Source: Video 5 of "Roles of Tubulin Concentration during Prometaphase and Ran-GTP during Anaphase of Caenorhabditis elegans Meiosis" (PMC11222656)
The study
The authors film oocytes and meiotic embryos inside living, anaesthetised C. elegans to study how the meiotic spindle forms without centrosomes, and how proteins of different size and charge are distributed between the nuclear or spindle region and the cytoplasm.

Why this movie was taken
It follows a probe and the endoplasmic reticulum (ER) together in a −1 oocyte (the most mature prophase-arrested oocyte) and on into meiosis, with no drug treatment. GFP::GCN4-pLI (green, top left) is a synthetic four-part GFP about the size of a tubulin dimer, not expected to bind tubulin-specific sites. HALO::ER (magenta, top right) marks the ER. mCherry::histone (red, bottom left) marks chromosomes, and also non-chromosomal histone in the nucleus. The bottom right panel, labelled Combine, merges the three. Spinning disk confocal; the methods give 30 s between images for such movies. No clock or scale bar is visible in the first and last frames.

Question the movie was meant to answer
Where are the tetrameric GFP and the ER relative to the chromosomes over time, and is there any relation between the two distributions?

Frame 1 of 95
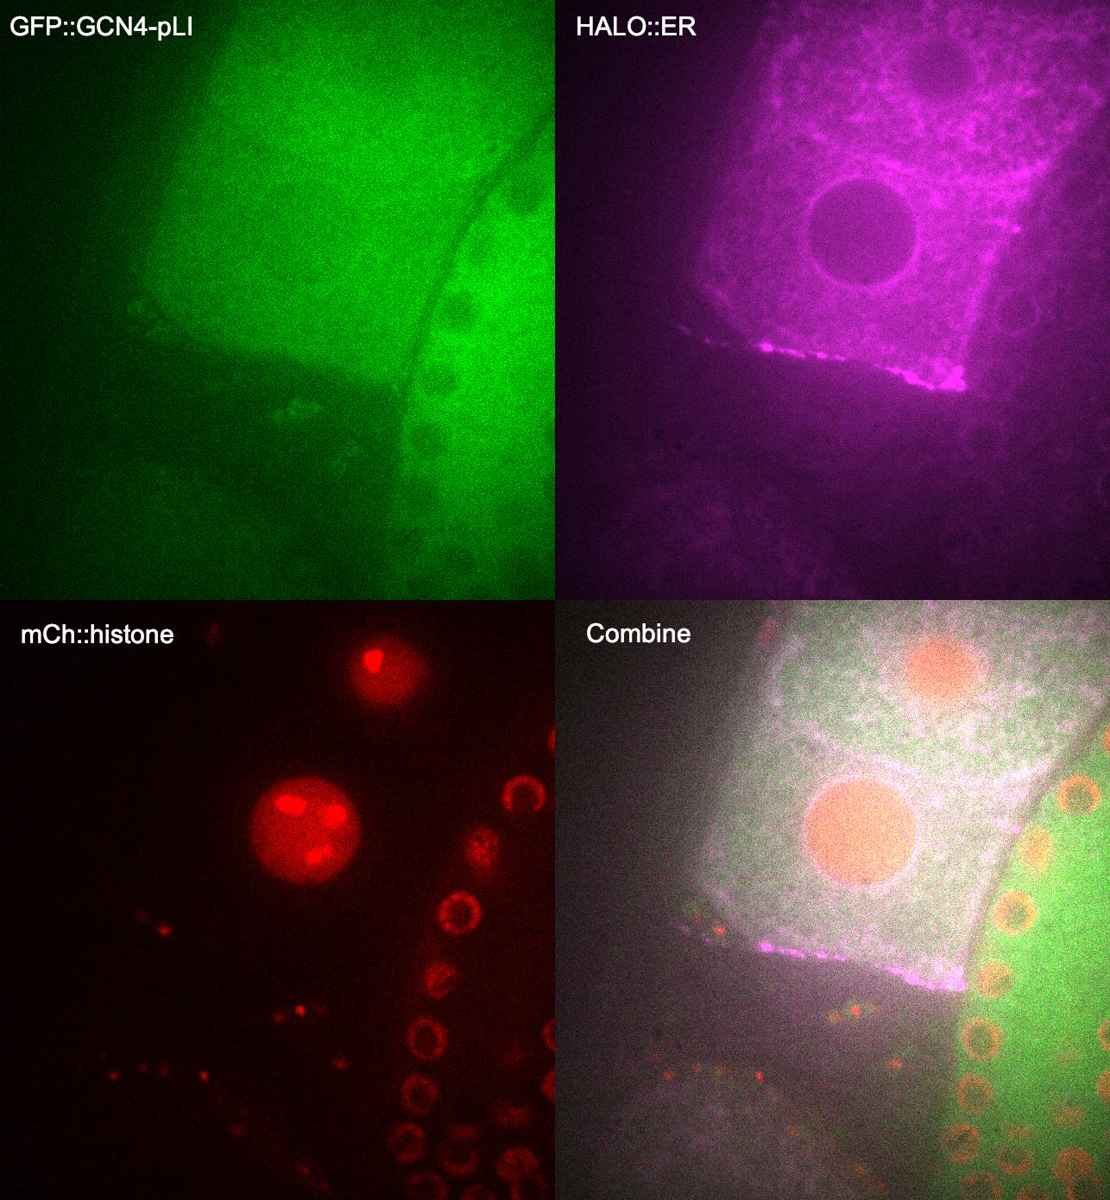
This is the proximal gonad of a living worm, where oocytes queue in single file and mature one at a time. The −1 oocyte is next to ovulate, the younger −2 oocyte lies behind it, and the neighbouring germline carries small nuclei with histone-marked chromatin around a dark centre, typical of pachytene. In *C. elegans*, a sperm-derived signal releases the −1 oocyte from prophase arrest. Its nuclear envelope then breaks down, the cell ovulates into the spermatheca, and six bivalents organise a spindle without centrosomes.

The experiment asks whether an inert, tubulin-sized protein gathers around the chromosomes once that barrier fails, and whether ER membranes, by enclosing or crowding that space, shape its distribution.

The −1 oocyte is still in late prophase (diakinesis). Three compact bivalents lie in this optical plane, free histone fills a sharply bounded round nucleus, and ER marker traces a smooth, continuous rim around it, with a mesh of ER throughout the cytoplasm and little inside. GFP::GCN4-pLI shows almost no nuclear-cytoplasmic contrast here, whereas it is clearly depleted from the germline nuclei. The oocyte envelope may therefore already admit the tetramer, although out-of-focus cytoplasm could mask some exclusion. No enrichment around the chromosomes is evident yet.

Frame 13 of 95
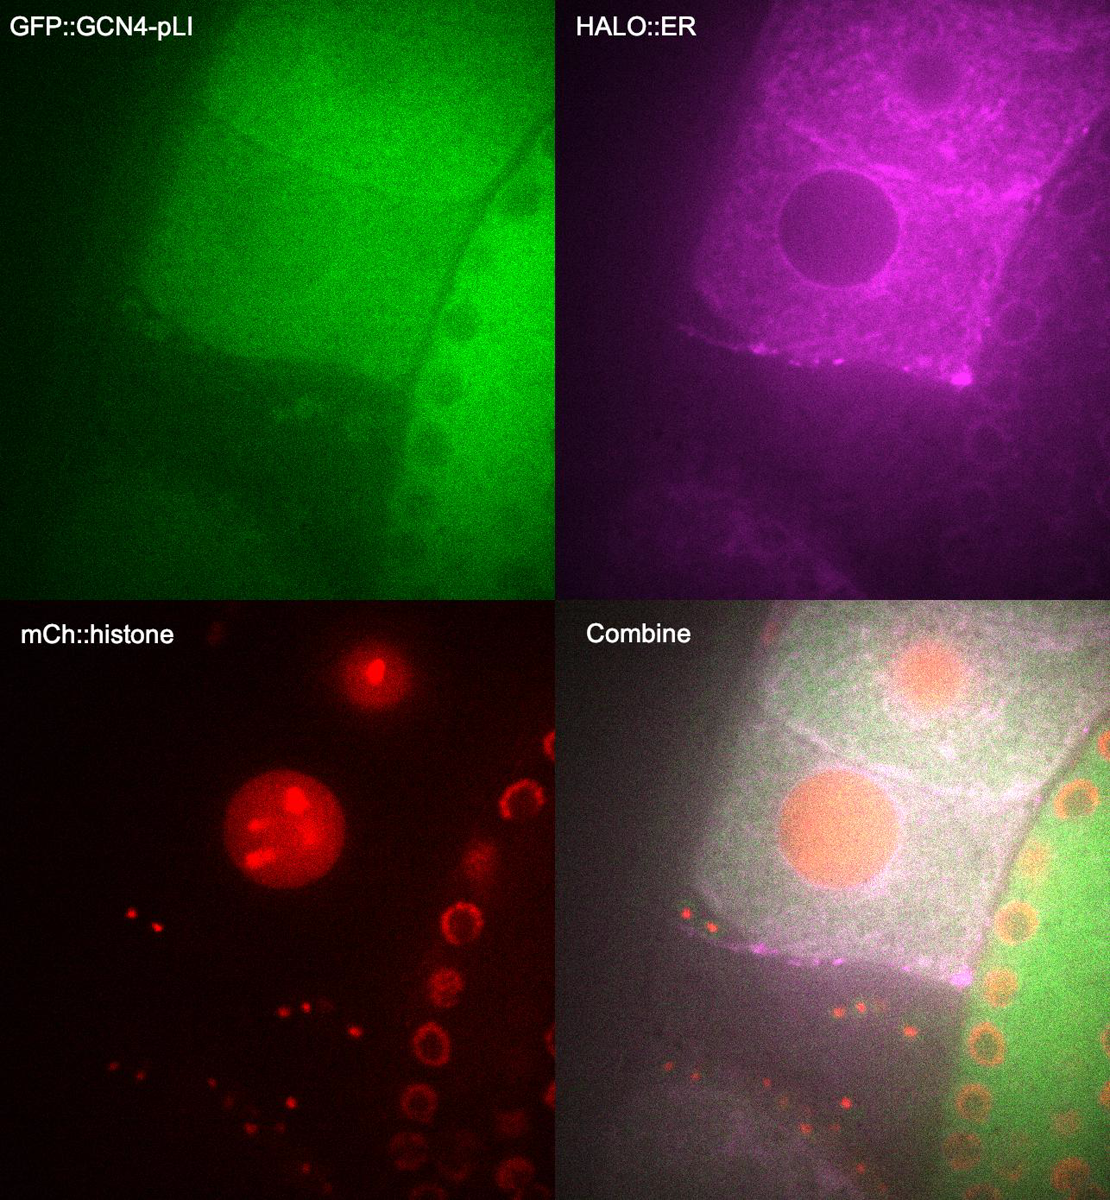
The −1 oocyte is still in prophase over these roughly six minutes (at 30 s per image), with its nuclear compartment intact. Free histone remains sharply confined inside an unbroken ER-marked rim, so the envelope has not broken down.

The nucleus shifts sideways toward one cortex while its cross-section widens gradually by about a tenth. In *C. elegans*, the maturing oocyte's nucleus is known to migrate before breakdown, so this may be an early part of that movement. The widening could be swelling, or simply a slice nearer the equator. The bivalents rearrange steadily, with up to four in view at once, probably through chromosome or nuclear movement in depth, with no sign of them gathering for spindle assembly.

GFP::GCN4-pLI stays nearly even across the rim, with no enrichment around the bivalents, while ER remains largely outside. ER exclusion alone therefore does not concentrate the tetramer at this stage. The compact histone spots beyond the oocyte's proximal end are probably sperm.

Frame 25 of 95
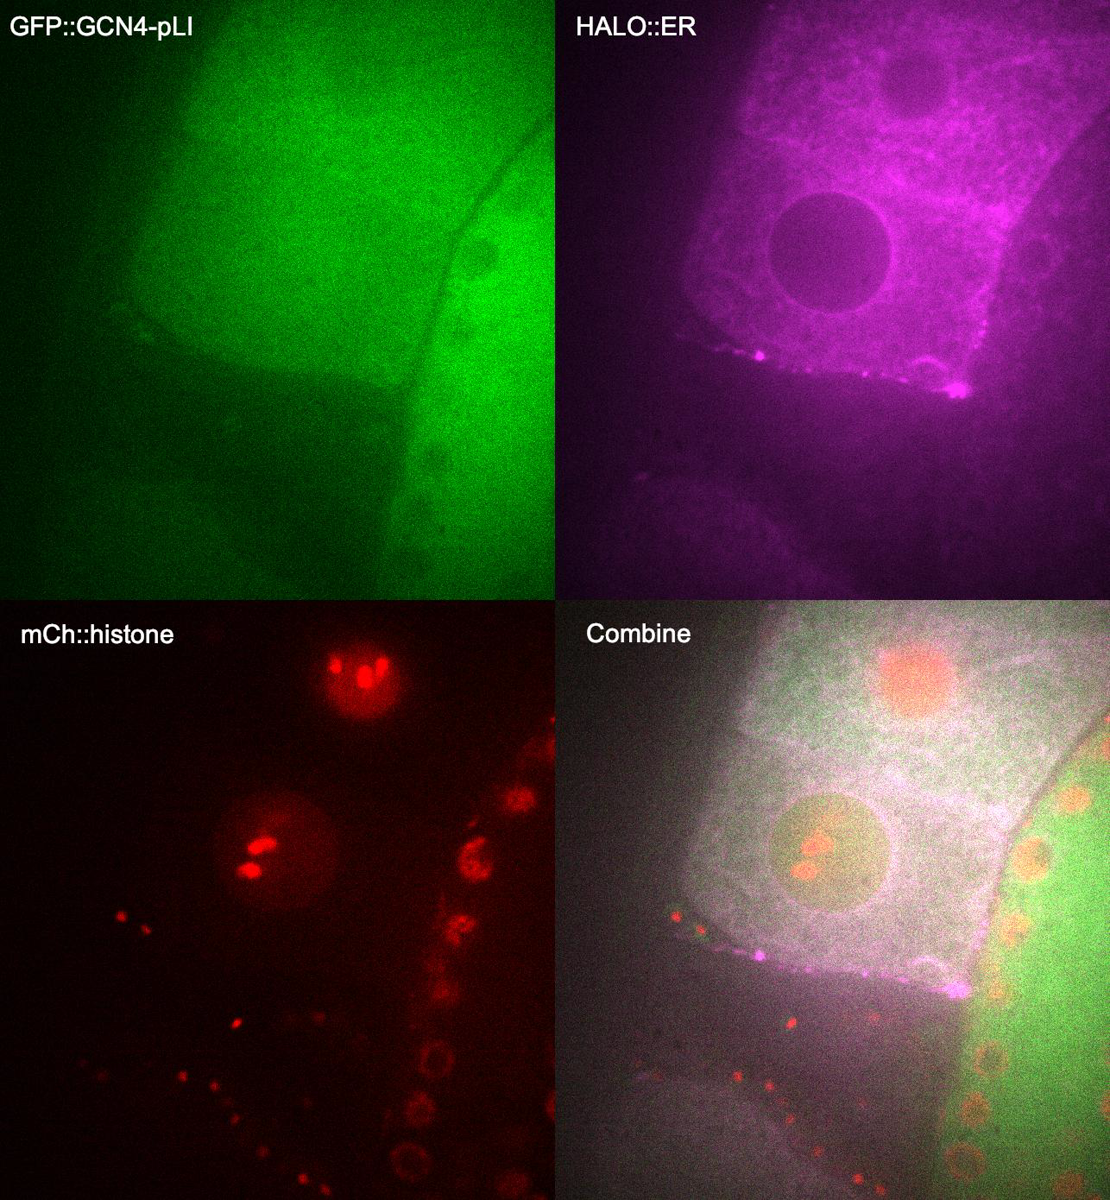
The −1 oocyte has begun nuclear envelope breakdown: the nucleus loses its barrier before its membrane comes apart. Free histone, steady until about frame 13, slips by roughly a quarter by frame 21 and then falls steeply, so only about a quarter is left now. The −2 nucleus keeps its free histone and the −1 nucleus keeps its outline, so bleaching or defocus is unlikely. Soluble histone is probably diffusing into the much larger cytoplasm through disassembling pores or small gaps, while chromatin-bound histone stays put.

GFP::GCN4-pLI changes in the opposite direction over the same minutes. It was about 2% dimmer inside the nucleus than just outside until about frame 16, draws level near frame 18, and is about 5% brighter inside by frame 22 and 9% now. The ER-marked rim still looks continuous and ER is excluded as before, so what accompanies the rise is the lost barrier, not new ER exclusion. The intact envelope probably held the tetramer below the level that this ER-poor space would otherwise take up.

The bivalents, scattered at frame 21, now lie close together off-centre. This may be early gathering for spindle assembly, although some could be out of plane.

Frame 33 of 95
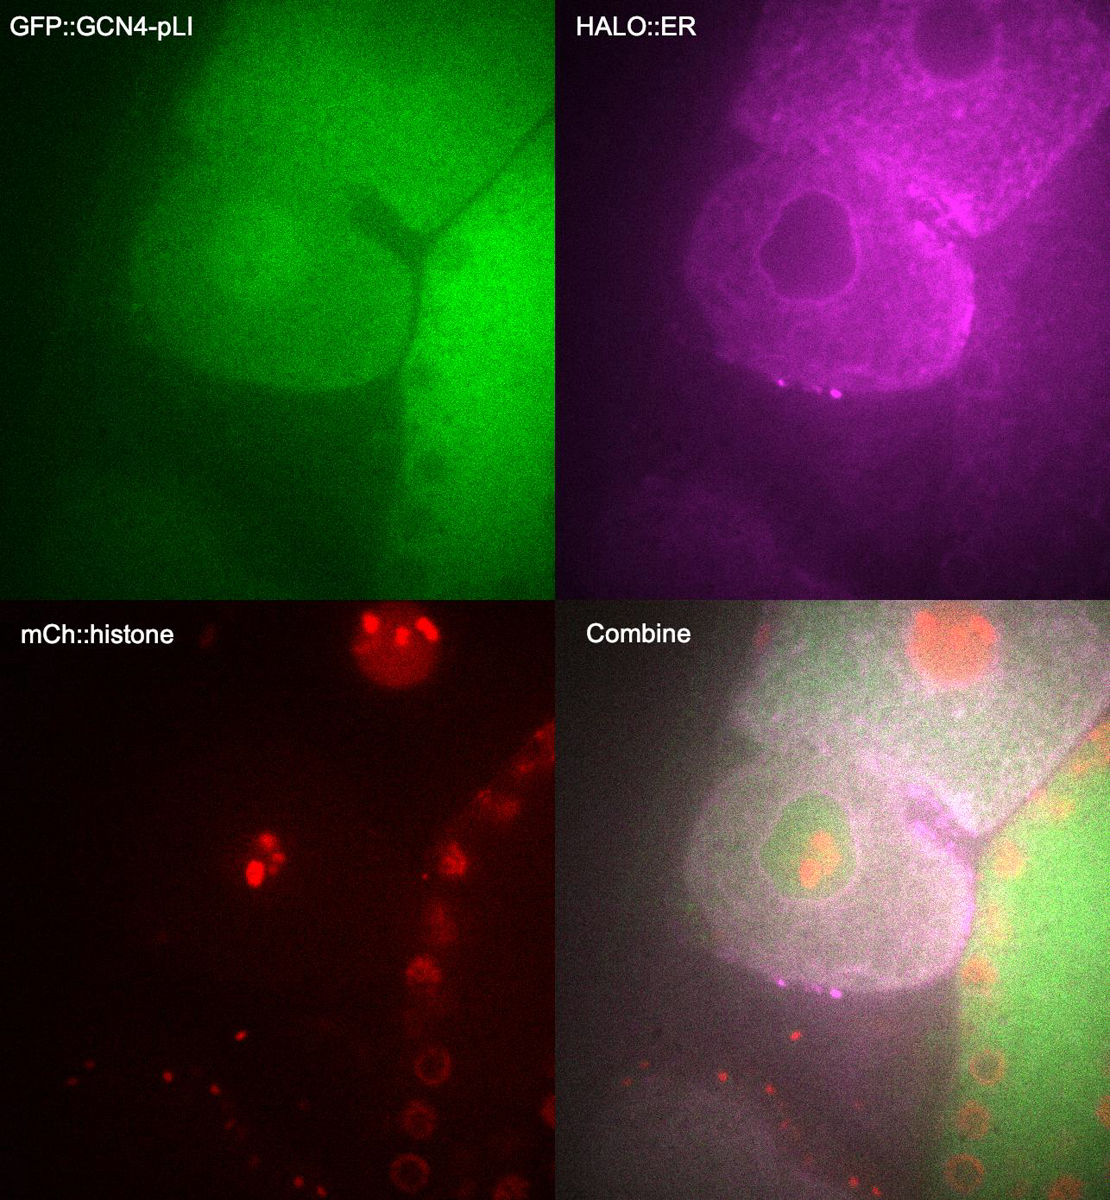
The permeabilised nuclear space of the −1 oocyte goes on concentrating GFP::GCN4-pLI. Over these roughly four minutes free histone fades to near background, and the small tetramer excess that arose with histone loss grows from about 9% to 12% by frame 30 and 14–18% at frames 32–33, when it becomes obvious by eye. It fills the ER-poor space enclosed by the rim rather than outlining the bivalents, which are slightly darker than their surroundings at frames 32–33, so chromosome binding is an unlikely cause. Since the probe should not bind tubulin sites, a plausible explanation is that organelles crowd the cytoplasm, leaving more room for soluble protein inside. The space excluded ER equally well before breakdown without any excess, so ER exclusion seems to need a permeable envelope to have this effect.

The ER-marked rim shrinks and turns irregular but stays largely continuous, as expected of a collapsing envelope remnant. Up to four bivalents now cluster tightly, supporting early gathering for spindle assembly. The oocyte rounds up and separates partly from the −2 oocyte, probably through cortical rearrangement and gonadal sheath contraction before ovulation.

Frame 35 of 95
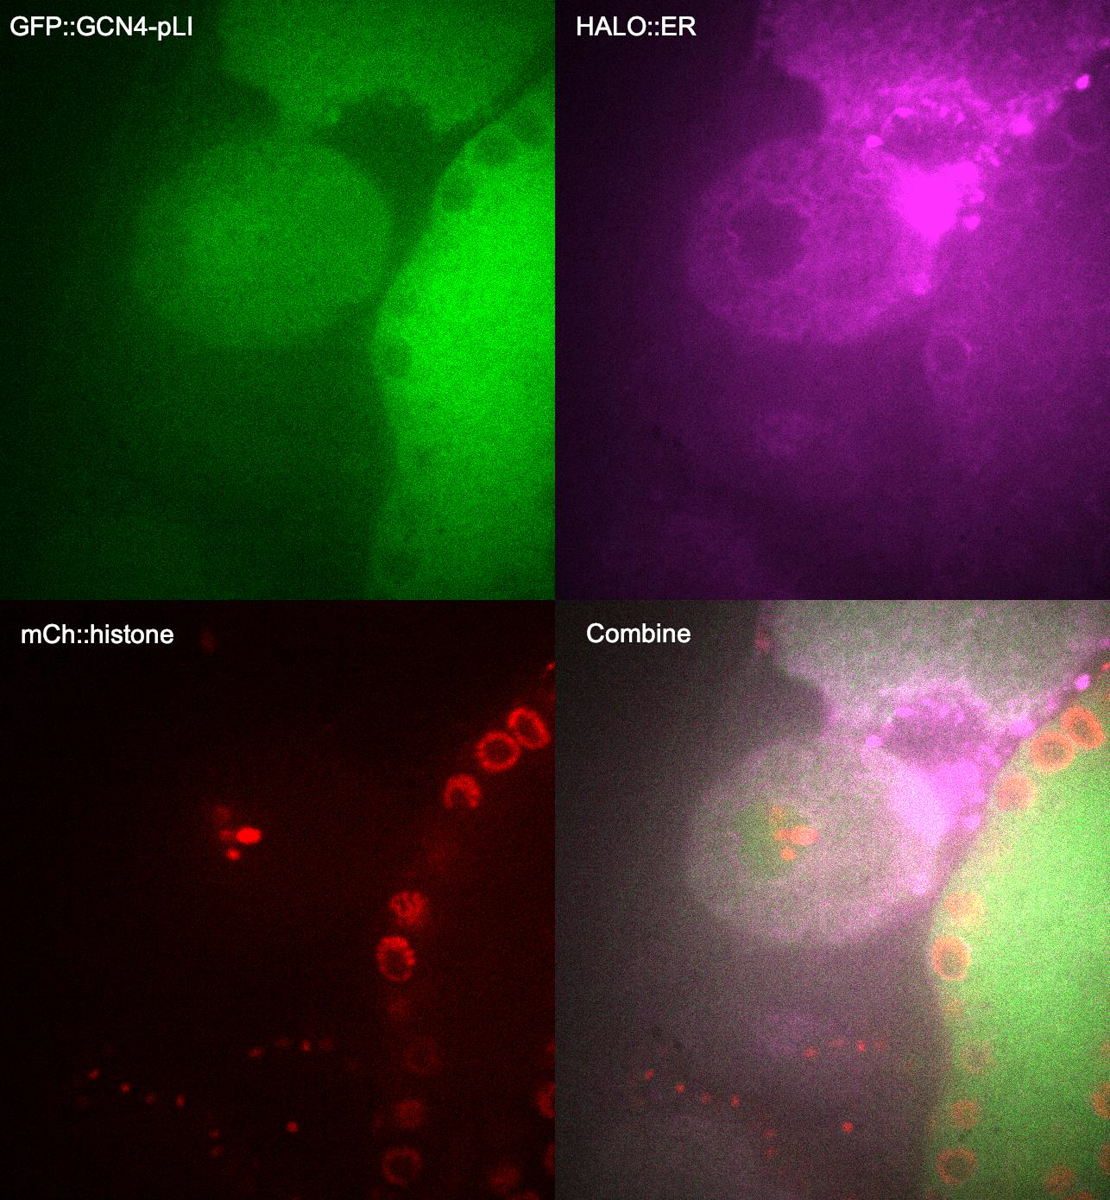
The −1 oocyte is being mechanically prepared for ovulation while its nuclear remnant collapses. In about a minute it rounds further and largely pulls away from the −2 oocyte, opening a wedge without GFP::GCN4-pLI. Intensely ER-marked, lumpy material appears there and against the oocyte's shoulder. Because the wedge lacks the germline-expressed tetramer, this is probably contracting, folding sheath rather than oocyte ER, though its identity is not shown. Sperm nuclei still lie beyond the oocyte, with no clear entry into the spermatheca.

The ER-marked rim, smooth and closed at frame 34, is ragged and smaller at frame 35, enclosing a reduced ER-poor space. This fits envelope collapse, although the germline and −2 nuclei show that the optical plane also changed, so some of the shrinkage may be a shallower slice.

GFP::GCN4-pLI remains enriched in that space nearly as strongly as at frame 34, despite the ragged rim, so a smooth, closed envelope is not needed to keep it there. The clustered bivalents lie toward one edge of the space, strengthening the case that the tetramer follows the ER-poor volume rather than the chromosomes.

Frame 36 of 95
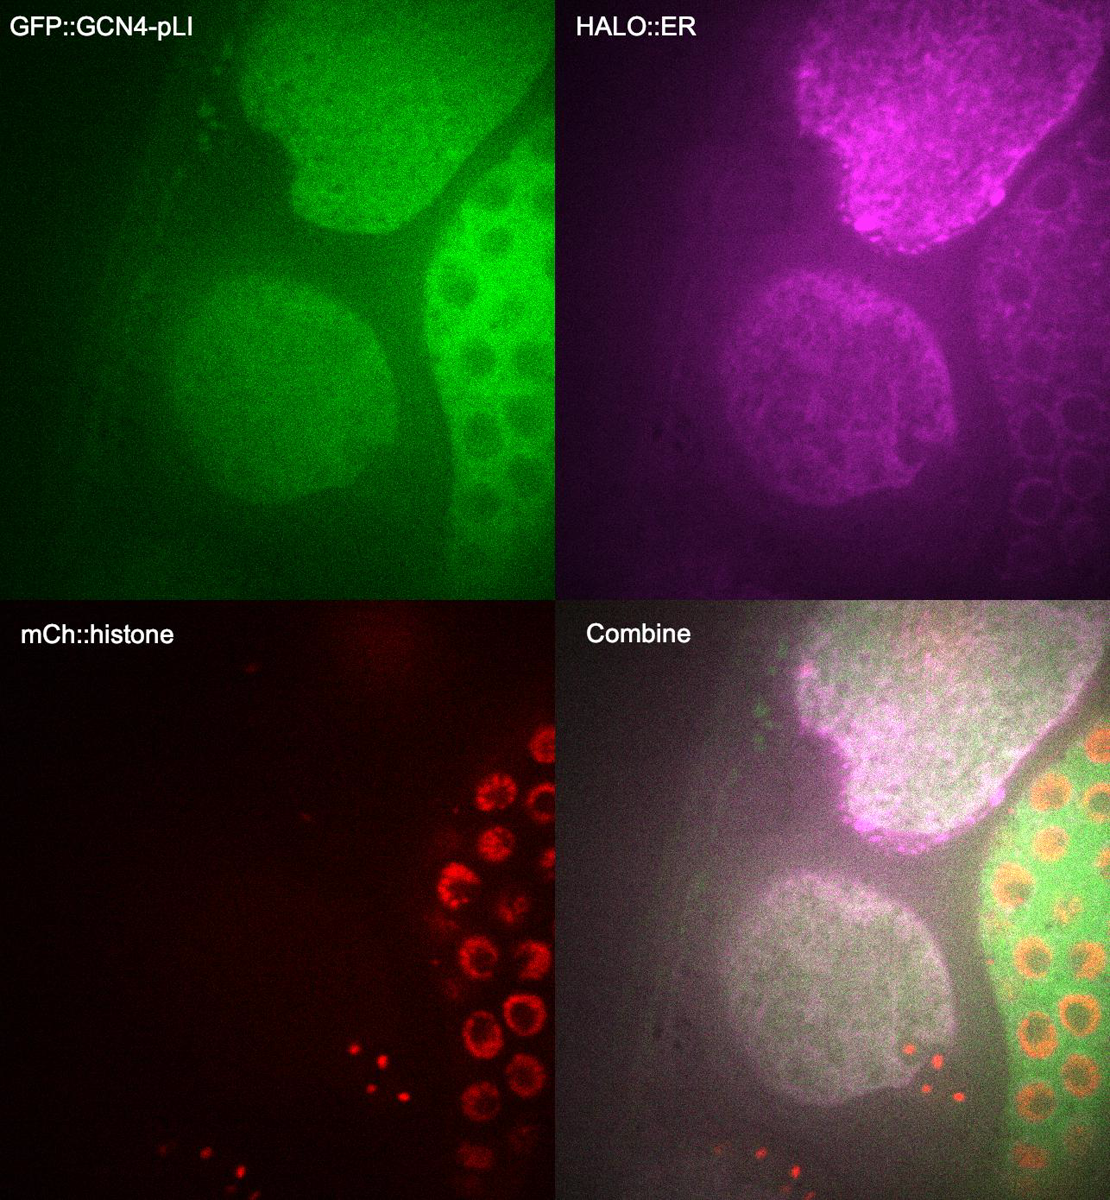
The −1 oocyte is now detached from the −2 oocyte and has moved proximally to meet the sperm, so ovulation is under way. A gap without germline GFP::GCN4-pLI opens between the two cells, and four compact sperm nuclei lie at a notch in the oocyte's margin. Sheath contraction and spermathecal dilation normally drive this entry. The oocyte is probably at or inside the spermatheca, but its wall is unlabelled and fertilisation is not shown.

The spindle region has left view: neither bivalents nor an ER-poor space is visible, and ER forms a patchy mesh across the section. Different germline nuclei are in view and the −2 nucleus is only a diffuse histone haze, so the optical plane changed; this is no evidence that the envelope remnant dispersed. The tetramer's even signal therefore samples cytoplasm only, and cannot show whether enrichment persists around the chromosomes.

